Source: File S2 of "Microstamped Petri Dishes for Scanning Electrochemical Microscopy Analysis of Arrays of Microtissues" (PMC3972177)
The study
The authors hot-emboss arrays of round microwells (nominally 400 µm diameter, 200 µm deep, 800 µm between wells) into commercial polystyrene Petri dishes. They test the dishes as a platform for culturing several cell lines and analysing them in place with a scanning electrochemical probe.

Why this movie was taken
It is part of the basic description of cell culture in the dish. C2C12 mouse myoblasts were seeded (about 500,000 cells per dish), centrifuged into the wells, and the medium was changed to remove excess cells outside the wells. The dish carries a cell-repellent Pluronic F-127 coating. No drug treatment or fluorescent marker is mentioned; the view appears to be ordinary transmitted light. Four circular microwells are in view. Imaging starts immediately after seeding. The caption says one image every 10 min for 24 h, but the file has 99 frames (about 16 h at that interval), so the exact total time is unsure. No clock or scale bar; the well diameter (about 400 µm) gives the scale.

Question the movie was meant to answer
What do the seeded cells do inside the microwells over the first day, and on what time scale?

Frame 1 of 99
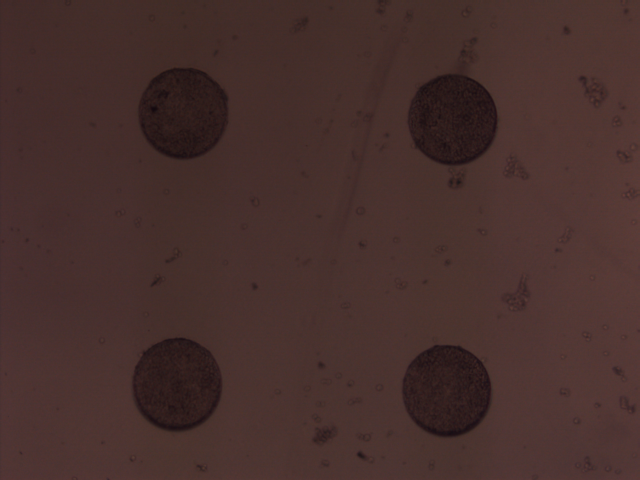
The C2C12 myoblasts have just been packed into the wells and have not yet organised themselves. Each well holds a dense, finely granular cell layer reaching the wall all round, with no cell-free gap and no consolidated mass. The grain probably reflects many rounded cells scattering transmitted light, although individual cells and the depth of the layer cannot be resolved. The few cells left on the flat plastic between wells are round, single or in small clumps, with no clear spreading, as expected for freshly detached cells on a repellent surface.

C2C12 cells are adherent mouse muscle precursors. On ordinary culture plastic, their integrins grip adsorbed matrix proteins, and actomyosin pulls against those contacts as the cells flatten and crawl. Pluronic F-127 hinders protein adsorption and so should deny them this grip. Their other partners are neighbouring cells, which they can bind through cadherins, notably N- and M-cadherin, and pull on with the same contractile cortex.

The movie therefore tests a balance: whether crowded cells attach and spread on the well, stay loose, or bind one another and contract into an aggregate, and how quickly. Uniform filling at the start makes any later retreat from the wall a useful readout of cohesion.

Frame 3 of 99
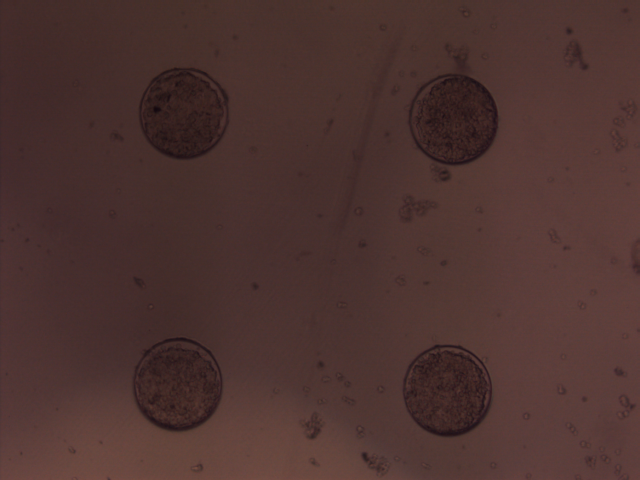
The myoblasts have begun to pull together as a sheet and away from the well wall, within about 20 min at the stated interval. A thin cell-free crescent appears in all four wells by the first 10 min and then widens to a few tens of µm, bounded by a continuous, slightly scalloped cell margin. Cells that were merely loose should not keep such an edge, so the layer probably already coheres through early cadherin contacts, with cortical actomyosin supplying the pull. This is fast enough to use proteins already present.

The gap is uneven, mostly along one side of each well, suggesting residual contact elsewhere or some passive settling or sliding. The coarser grain fits cells clustering locally, although a focus shift could add to it.

Between the wells, cells stay round and clumps shift too far between frames for crawling. They are probably carried by the medium, which supports weak anchorage on the Pluronic-coated surface.

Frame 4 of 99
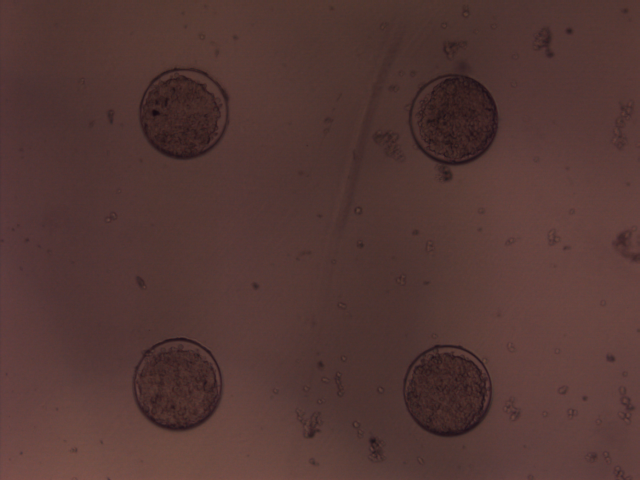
The myoblast layers keep contracting as coherent sheets. In the ten minutes since the last frame, the cell-free gap widens in all four wells, most clearly in the upper left one, where the margin has drawn back from the top and right wall by roughly 30-40 µm. The gap opens on different sides, toward the left in the upper right well but at the top and right in others, so a shared tilt or flow is a poor sole explanation. Tension within each layer, released where wall contact is weakest, fits better. The opposite side stays against the wall, perhaps through residual adhesion or simple resting contact.

A few round cells remain in the gap of the lower left well, probably not yet bound firmly enough to be pulled along.

Between wells, several separate cells now lie in a short chain, and clumps have again shifted. Drifting cells that collide may be sticking to each other more readily than to the Pluronic-coated plastic.

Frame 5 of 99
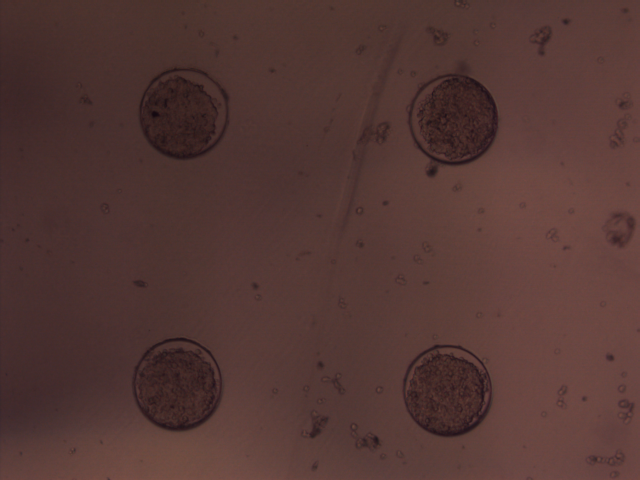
The myoblast layers go on shrinking, and their release from the wall is spreading around the rim. In the upper left well the margin retreats roughly another 10-15 µm along its right and upper right side. The upper right layer does not widen its left-hand gap measurably, but begins to free itself lower down, at its lower left. The lower left layer now also shows a clear gap at its upper left, where a few cells had still sat near the wall. Those cells now appear to lie along the layer's edge, so the margin may be gathering stragglers through new cell-cell contacts, though they could also have rolled there. The edge stays bumpy, with single round cells still visible, so adhesion has joined the cells without yet smoothing them into a compact mass.

Between the wells, a loose cluster left of the upper right well is now smaller and tighter, and other clumps have drifted and changed shape. Small free groups can probably cohere without a wall, although tumbling or losing cells could also change their outline.

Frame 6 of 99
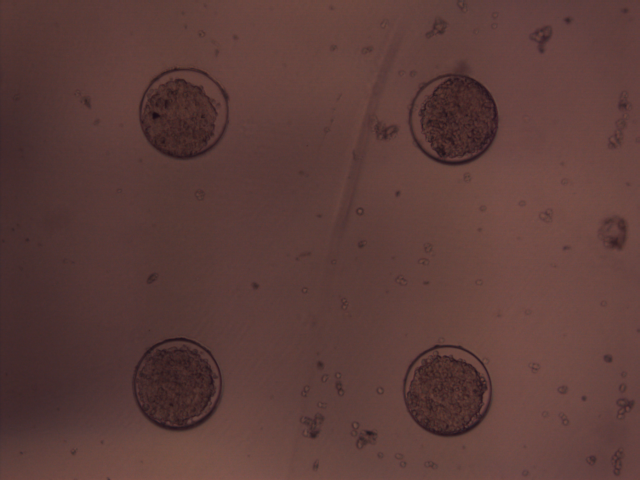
The myoblast layers are still contracting, and the lead is passing from one layer to another. The upper left layer slows: its free margins withdraw only about 5-10 µm, after larger steps before. The lower right layer instead speeds up, drawing in its top and right margins by about 8-9 µm, and the upper right layer lets go of the wall beneath it, its lower margin rising by about 12 µm. The lower left layer hardly shrinks but shifts upward by several µm, opening a gap at its lower right. Each layer probably advances when a new stretch of wall contact gives way and then waits, so one slow interval in one well is not a general slowdown.

At the upper left of the upper left layer, a few round cells now stand out in a newly opened gap as the main margin recedes. These cells are probably less firmly coupled to the layer, so cohesion is still incomplete at its edge.

Between the wells, groups keep drifting and rearranging, and one loose group near the lower wells now appears as separate cells and pairs. This weakens my earlier suggestion that small free groups were cohering: many of their contacts may be brief.

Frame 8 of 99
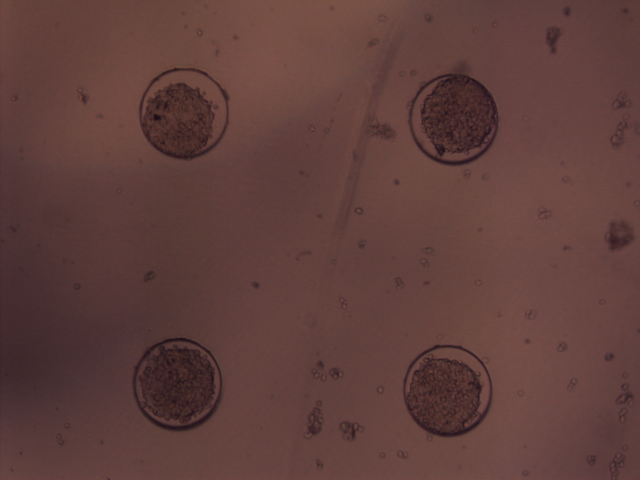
The myoblast layers are still contracting, and they are now letting go of wall that had held them. The lower left layer shows this best. Its left and lower margins draw back about 15-20 µm while its right margin barely moves, leaving a gap around nearly the whole layer. Sliding to one side would have closed a gap elsewhere, so this favours real shrinkage under actomyosin tension. The upper right layer opens a similar gap along its bottom, leaving a dark clump jutting out at the lower left. The lower right layer draws in its right margin by about 25 µm and frees part of its lower right edge, where a few cells lag behind.

The upper left layer's top and right margins retreat about 17 µm in 20 min. That is slower than its first large step but no slower than in the interval just before, so the pause there was brief. Round cells bead its edge, so marginal cells are probably held by fewer contacts than those inside.

Between the wells, cells stay round and groups keep drifting and regrouping, still without visible spreading.

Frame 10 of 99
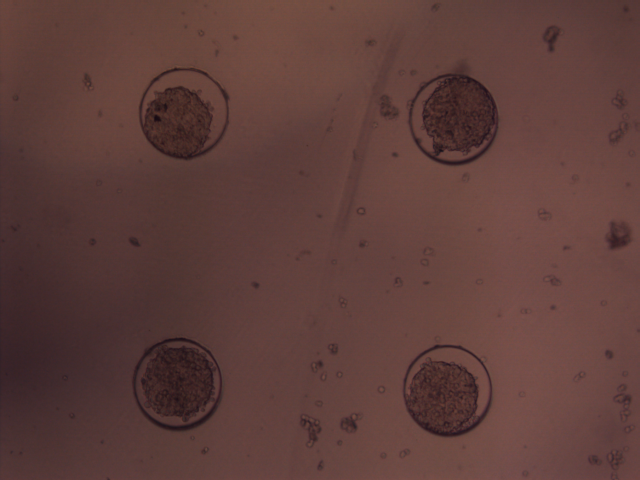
The myoblast layers keep shrinking, each at its own pace, and their edges are beginning to tidy. In the lower right well the top and right margins draw in about 10-15 µm over 20 min. The cells that lagged along its lower right edge now lie closer to the main mass, and a bump on its right side has flattened. Marginal cells are probably being pulled in as they form more contacts, with cortical tension evening out the boundary, though cells could also have settled against it.

The upper left layer retreats a similar distance from the top and less from the right, and still rests near the lower left wall. The lower left layer narrows by about 9 µm and also shifts upward, so its lower margin withdraws about 15-20 µm while its upper one stays put. Only the upper right layer changes slightly, by about 4 µm, and keeps its protruding clump. The pace is perhaps set by packing and remaining wall contact.

Between the wells, a group of about four cells strings out into a row, and only a pair remains there. This again suggests that contacts outside the wells are weak.

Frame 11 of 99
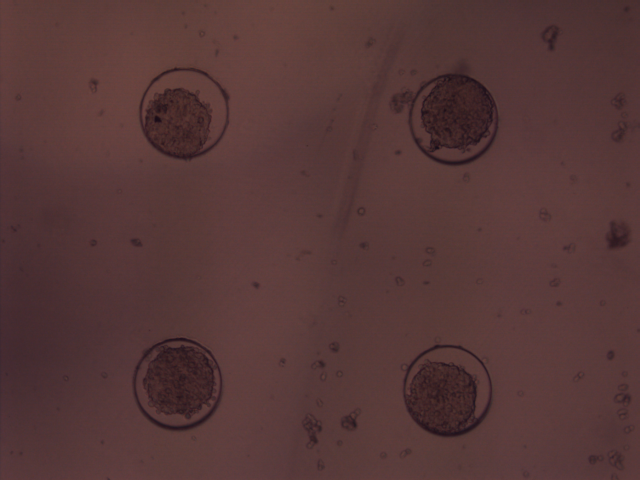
The myoblast layers keep tightening slowly, and the upper right one shows most clearly how uneven wall release can be. Its lower margin draws in by roughly 10-15 µm and its lower right edge begins to clear the wall, while the protruding clump at the lower left stays near the wall. The clump now stands out as a narrow projection with a thin tail tapering toward the wall. That shape is what cells stretched between a wall hold and a contracting mass would take, so some residual anchorage is probable, although a caught fibre or trailing debris could look similar at this resolution.

The upper left and lower right layers shrink by no more than about 10 µm, and the lower left barely narrows. Round cells still bead its lower and right edges, so the smoothing I suggested earlier is not yet general.

Between the wells, a loose cluster shifts at least 60 µm toward the upper right well, too far for crawling in ten minutes, so anchorage there remains weak.

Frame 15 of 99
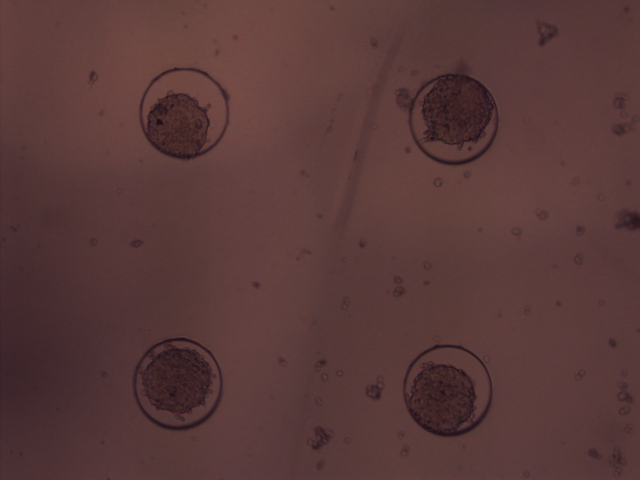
The myoblast layers are now compacting into bodies with clearer edges, while loosely held cells are left standing out around them. In the lower left well the main mass narrows by about 15 µm and its outline sharpens, but round cells and short chains project from it. Interior cells have probably gained enough contacts to share tension, whereas cells held by one or two contacts lag, so compaction outpaces tidying of the rim.

In the upper right well the protruding clump moves about 45 µm, in fairly even steps, away from the wall with the retreating mass, and is now nearly continuous with it. Thin tails still trail from it toward the wall, so any hold there has slipped or failed gradually and cell-cell traction probably won. The upper left layer now narrows by only about 5 µm per 10 min, against 8-9 earlier, and the other three by 3-4 µm: this is the first slowdown shared by all four layers.

Between wells, one compact clump drifts well over 100 µm in the last ten minutes and keeps its form, while the loose group it leaves behind only rearranges. Compact free groups thus hold together better than loose ones.

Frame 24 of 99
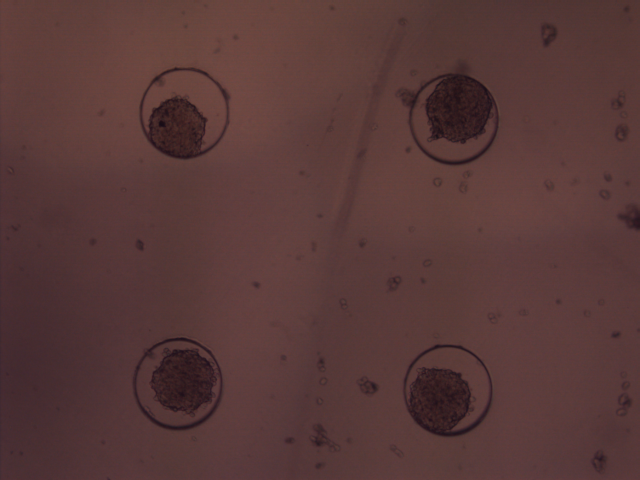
The myoblast layers are now behaving as cohesive bodies, still shrinking but only slowly: over about 90 min all four narrow by roughly 20-25 µm. In the lower left well most of the left-side retreat comes in the last 30 min, when the whole body also slides toward the right wall by about 25-30 µm. That late retreat is therefore largely displacement, which suggests its cells are bound to each other more firmly than to the coated floor. Drift or uneven residual contact could supply the push.

The other three masses draw in their free edges by about 15-25 µm. All four now pass clearly less light than the medium around them, a change too large for the almost steady lamp to explain and one that had not accompanied the first rapid shrinkage. It fits cells piling into a thicker, tighter body only after the layer has pulled together. The chain projecting from the upper left mass is gone, probably pulled in, while round cells still bead the rims and the upper right clump still juts out.

Between the wells, an open triangular group closes into a compact clump, and two neighbouring clumps near the lower right corner join. Free groups can thus contract without a wall, reviving my earlier suggestion.

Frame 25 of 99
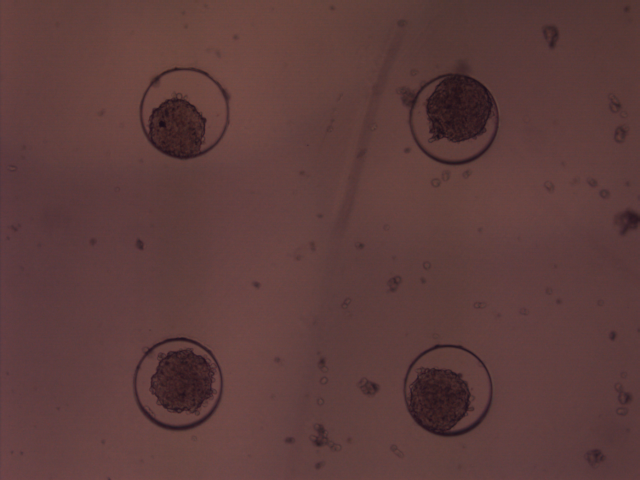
The myoblast masses barely change size in these ten minutes, but the lower left body turns. Its slide toward the right wall has stopped, and it rotates counterclockwise by roughly 8 degrees almost in place. The round cells on its rim travel with it: those at the upper left move down and left, those beneath move right, in step with the interior. They are therefore attached well enough to be carried along, even though they have not been drawn in. An intermittent slide followed by a turn fits passive movement on a floor with little grip better than steady crawling, though uneven pulling by its cells is not excluded.

The other three masses hold their outlines to within a few µm, and the clump on the upper right mass still juts out. Actomyosin tension may now be nearly balanced by the resistance of packed cells, so further compaction would depend on slow rearrangement and stronger junctions.

Between the wells, cells remain round and some pairs drift 50-80 µm, while the larger clump left of the lower right well stays compact.

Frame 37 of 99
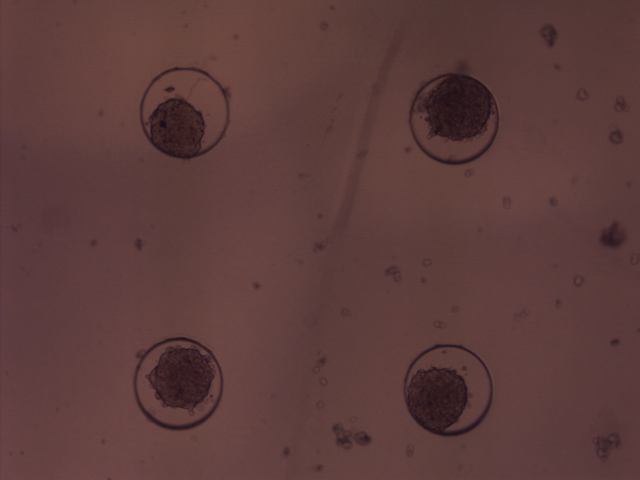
The myoblast masses have nearly stopped shrinking in outline and are now mainly consolidating. Over about two hours at the stated interval, none narrows by more than a few µm; the wider gap beneath the lower left mass comes from the whole body shifting upward by about 15 µm. All four nevertheless pass less light than before relative to the medium, and the upper left and lower right rims become smoother. Marginal cells have probably gained enough cadherin contacts to flatten against their neighbours while the body packs or thickens. Some round cells still bead the lower left mass, so this remains incomplete.

Material from outside is also reaching two wells. In the upper left, a blurred clump resting on the rim drops in and becomes a sharp, dark body in the gap, not yet touching the mass; a thin fibre has drifted in as well. In the upper right, a loose cluster slips over the left rim and now overlies the gap beside the mass. It is still blurred while the mass is sharp, so it probably sits higher up and contact is not shown. Gravity or flow probably delivered them.

Between the wells, the compact clump left of the lower right well drifts over 200 µm intact and ends beside another clump, supporting durable internal contacts with little grip on the coated plastic.

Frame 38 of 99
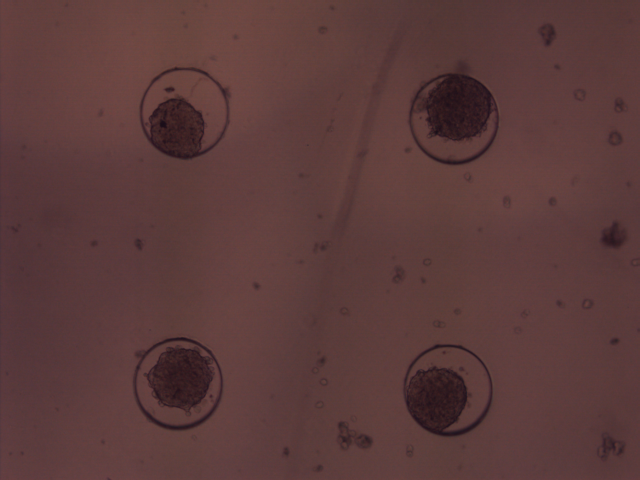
The lower left myoblast mass moves as one body again without getting measurably smaller. Over ten minutes its left-hand point shifts up, its lower projection shifts left by about 15 µm, and cells on its upper right move right and down. Together these shifts give a clockwise turn of a few degrees plus a leftward shift of about 9 µm, while a dark speck beside it in the well stays still. The rim cells largely keep their places relative to the mass, so cell-cell contacts probably transmit force across it and the coated floor offers little resistance. Since it turned the other way earlier, passive rocking by medium flow is likely, although uneven pulling by its cells could contribute.

A round cell remains at the tip of the lower projection, carried along but not drawn in. The other three masses barely change. In the upper right well the late arrivals remain a blurred patch overlying the gap beside their mass, probably still above it, and in the upper left well the dark body that fell in stays separate from the mass.

Between the wells, cells stay round and small groups keep shifting and regrouping.

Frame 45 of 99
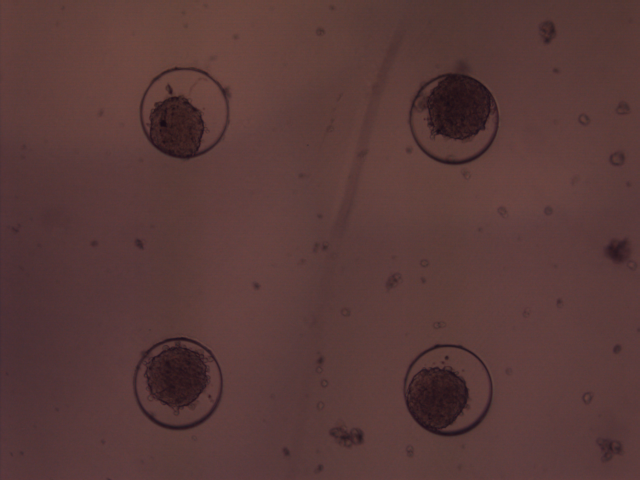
The lower left myoblast mass keeps turning clockwise as one body, now without a measurable loss of width. Over about 70 min its lower projection swings roughly 50 µm toward the left while the whole mass shifts left by only 15-20 µm, so rotation must account for much of that movement. This strengthens my earlier reading of a small turn. Its stepwise progress over successive frames fits weak floor grip with flow or uneven cell pulling, which remain inseparable here.

A small clump outside this well drifts inward onto the upper left rim, but has not clearly joined the mass. The lower right mass moves slightly away from the wall beneath it, and round cells now stand out along its free edge. The smoothing I reported there is therefore incomplete or reversible, unless focus has changed. The upper two masses barely change in size.

Between the wells, two touching clumps near the lower right well draw into a tighter row, again suggesting durable contacts, while single cells remain round.

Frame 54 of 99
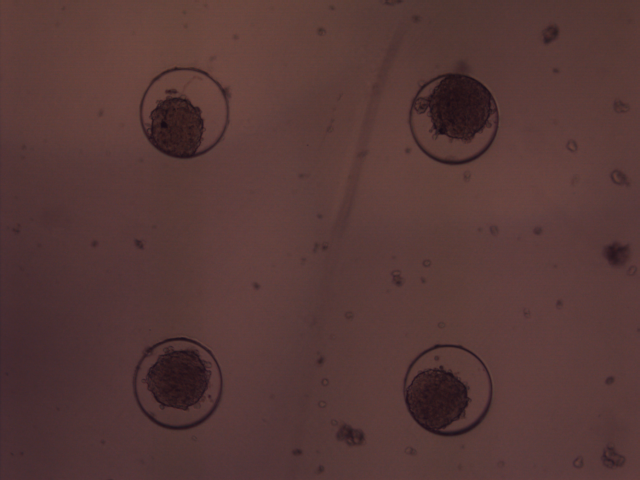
The myoblast masses have reached a near-plateau in width, while cells at their edges keep rearranging. Over about 90 min each narrows by only about 2-6 µm, suggesting that cortical tension is roughly balanced by the packed cells' resistance to further compression. The lower left mass now turns back: after drifting further left, it returns and rotates counterclockwise by roughly 15 degrees, undoing most of the earlier clockwise turn. Such rocking fits weak floor grip and changing flow better than a sustained, cell-driven rotation. Its lower projection has shortened into a broader, blunter corner, with its tip cell now drawn close, while a few other round cells still bead the underside.

In the upper right well, the late arrivals come into focus only in the last 20 min or so and now form a rounded, sharply outlined cluster against the mass. They have probably just settled to its level, so their failure to merge so far says little. Round cells still bead the other rims, and the dark body in the upper left well still lies off its mass.

Between the wells, the clump left of the lower right well shortens from roughly 150 to 120 µm, again fitting cohesion without a wall, although tumbling could contribute. No cells visibly spread.

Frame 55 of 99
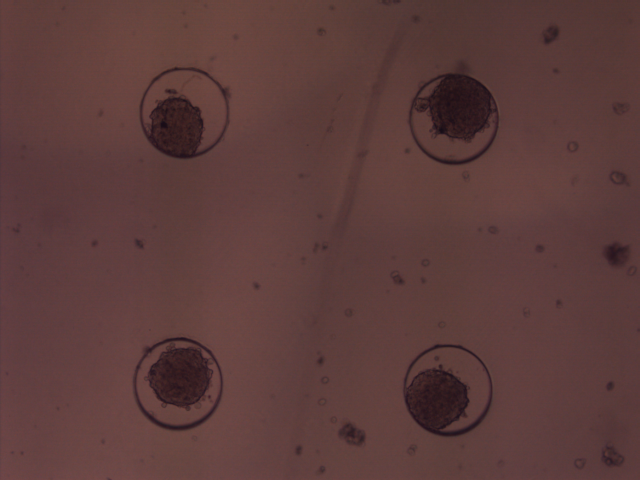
The lower left myoblast mass makes another small shift as one body, with little change in size. It moves about 9 µm right and 9-10 µm up within ten minutes, so the withdrawal of its lower margin and the advance of its upper one are mostly displacement rather than contraction. The real shape change is local: the blunt lower corner flattens into a smooth curve, and the cell at its tip is left outside as a separate round cell. A corner costs more surface than a curve, so cortical tension, shared through cell-cell contacts, would tend to pull it in and leave a weakly joined cell behind.

The other round cells show two levels of coupling. One beneath the left part of the mass moves with it step for step, so it is attached. A fainter one at the lower right and the dark specks beside it stay put, so they probably lie free on the floor.

The other three masses hold their size and position, and the late cluster in the upper right well is still unmerged. Between the wells, cells remain round and make mostly small shifts.

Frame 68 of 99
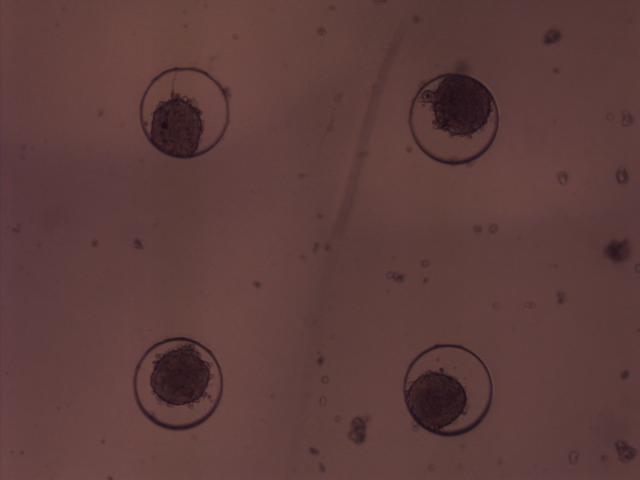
The myoblast masses are compacting again, by roughly 5-12 µm in width over about 130 min, most in the upper right well, where the lower margin draws up about 20 µm. The plateau I described was therefore a slow phase, not an end point. The lower left rim smooths and the upper left mass draws its left side off the wall. Cortical tension probably keeps advancing as packed cells rearrange and strengthen their junctions.

The masses also gain material. The clump on the lower left well's rim drops in early, crosses the gap and is no longer separate once it reaches the mass. The dark body in the upper left well settles onto the top of its mass and merges into the outline within about an hour. The fibre that had drifted in there now projects from the same spot. In the upper right well the dark clump projecting at the lower left is drawn in or hidden, while the late cluster shifts about 50 µm and stays a distinct knob beside the mass. Touching is thus not the same as merging, which probably needs broader junctions.

Round cells still bead every rim. They could be weakly attached or damaged cells, or cells rounding for division; transmitted light cannot distinguish these. No cells spread between the wells.

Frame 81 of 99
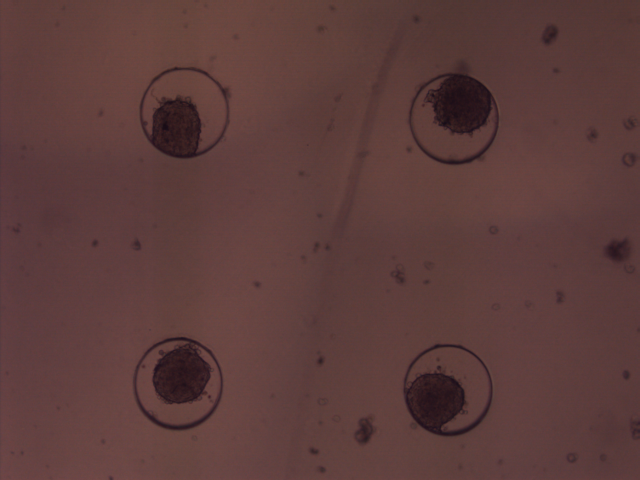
The myoblast masses keep compacting slowly, and wall contact still shapes them. Over about 130 min the upper left mass narrows by roughly 20 µm across and lowers its free top by about 10 µm, while its base stays against the wall, so it is now longer than it is wide. The other three draw in their free margins by only about 7-14 µm, fitting cortical tension working against densely packed cells.

The lower right mass departs from the smoother outline it had been gaining. Its lower right margin pulls back and leaves a tapered point reaching the wall, probably a small group still adhering there or lagging behind the body. The fine fibre on the upper left mass swings from pointing at the rim above to pointing toward the left wall while its base stays on the mass. It drifted in from outside and swings freely, so it is probably a stray fibre rather than a cellular tether under tension.

In the upper right well, the late cluster loses its smooth outline and becomes a ragged fringe without visibly merging, so its cells' contacts are probably rearranging. Round cells persist on every rim, and cells between the wells stay unspread.

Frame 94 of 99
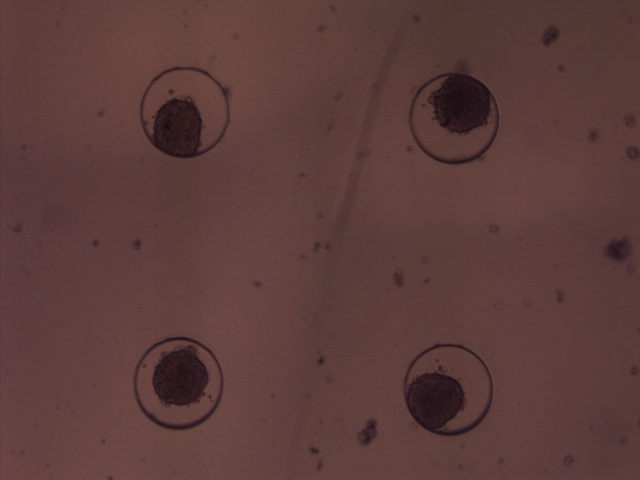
The myoblast masses are now rounding and tidying their surfaces more than shrinking: over about 130 min, widths fall by roughly 10 µm at most, while all four go on passing slightly less light relative to the medium. Packing or thickening probably continues behind a nearly fixed outline, although cells losing transparency would look the same. The lower left mass loses its blunt upper corner and becomes nearly circular, leaving several round cells clustered on the rim above it. Cortical tension has probably been carried around the rim through maturing junctions, while those outer cells remain weakly coupled. The tapered point of the lower right mass shortens, so that lagging group is probably being drawn in.

In the upper right well, the ragged fringe of late arrivals mostly closes into a small angular shoulder, the clearest sign yet of their incorporation, although some could lie hidden beneath the mass. The upper left mass rounds its free side but still rests on the wall. Its fibre folds down against the mass within the first hour and is then lost from view, leaving one round cell standing clear above.

Between the wells, a loose group tightens into a compact clump, again without spreading, which favours cell-cell over cell-surface adhesion.

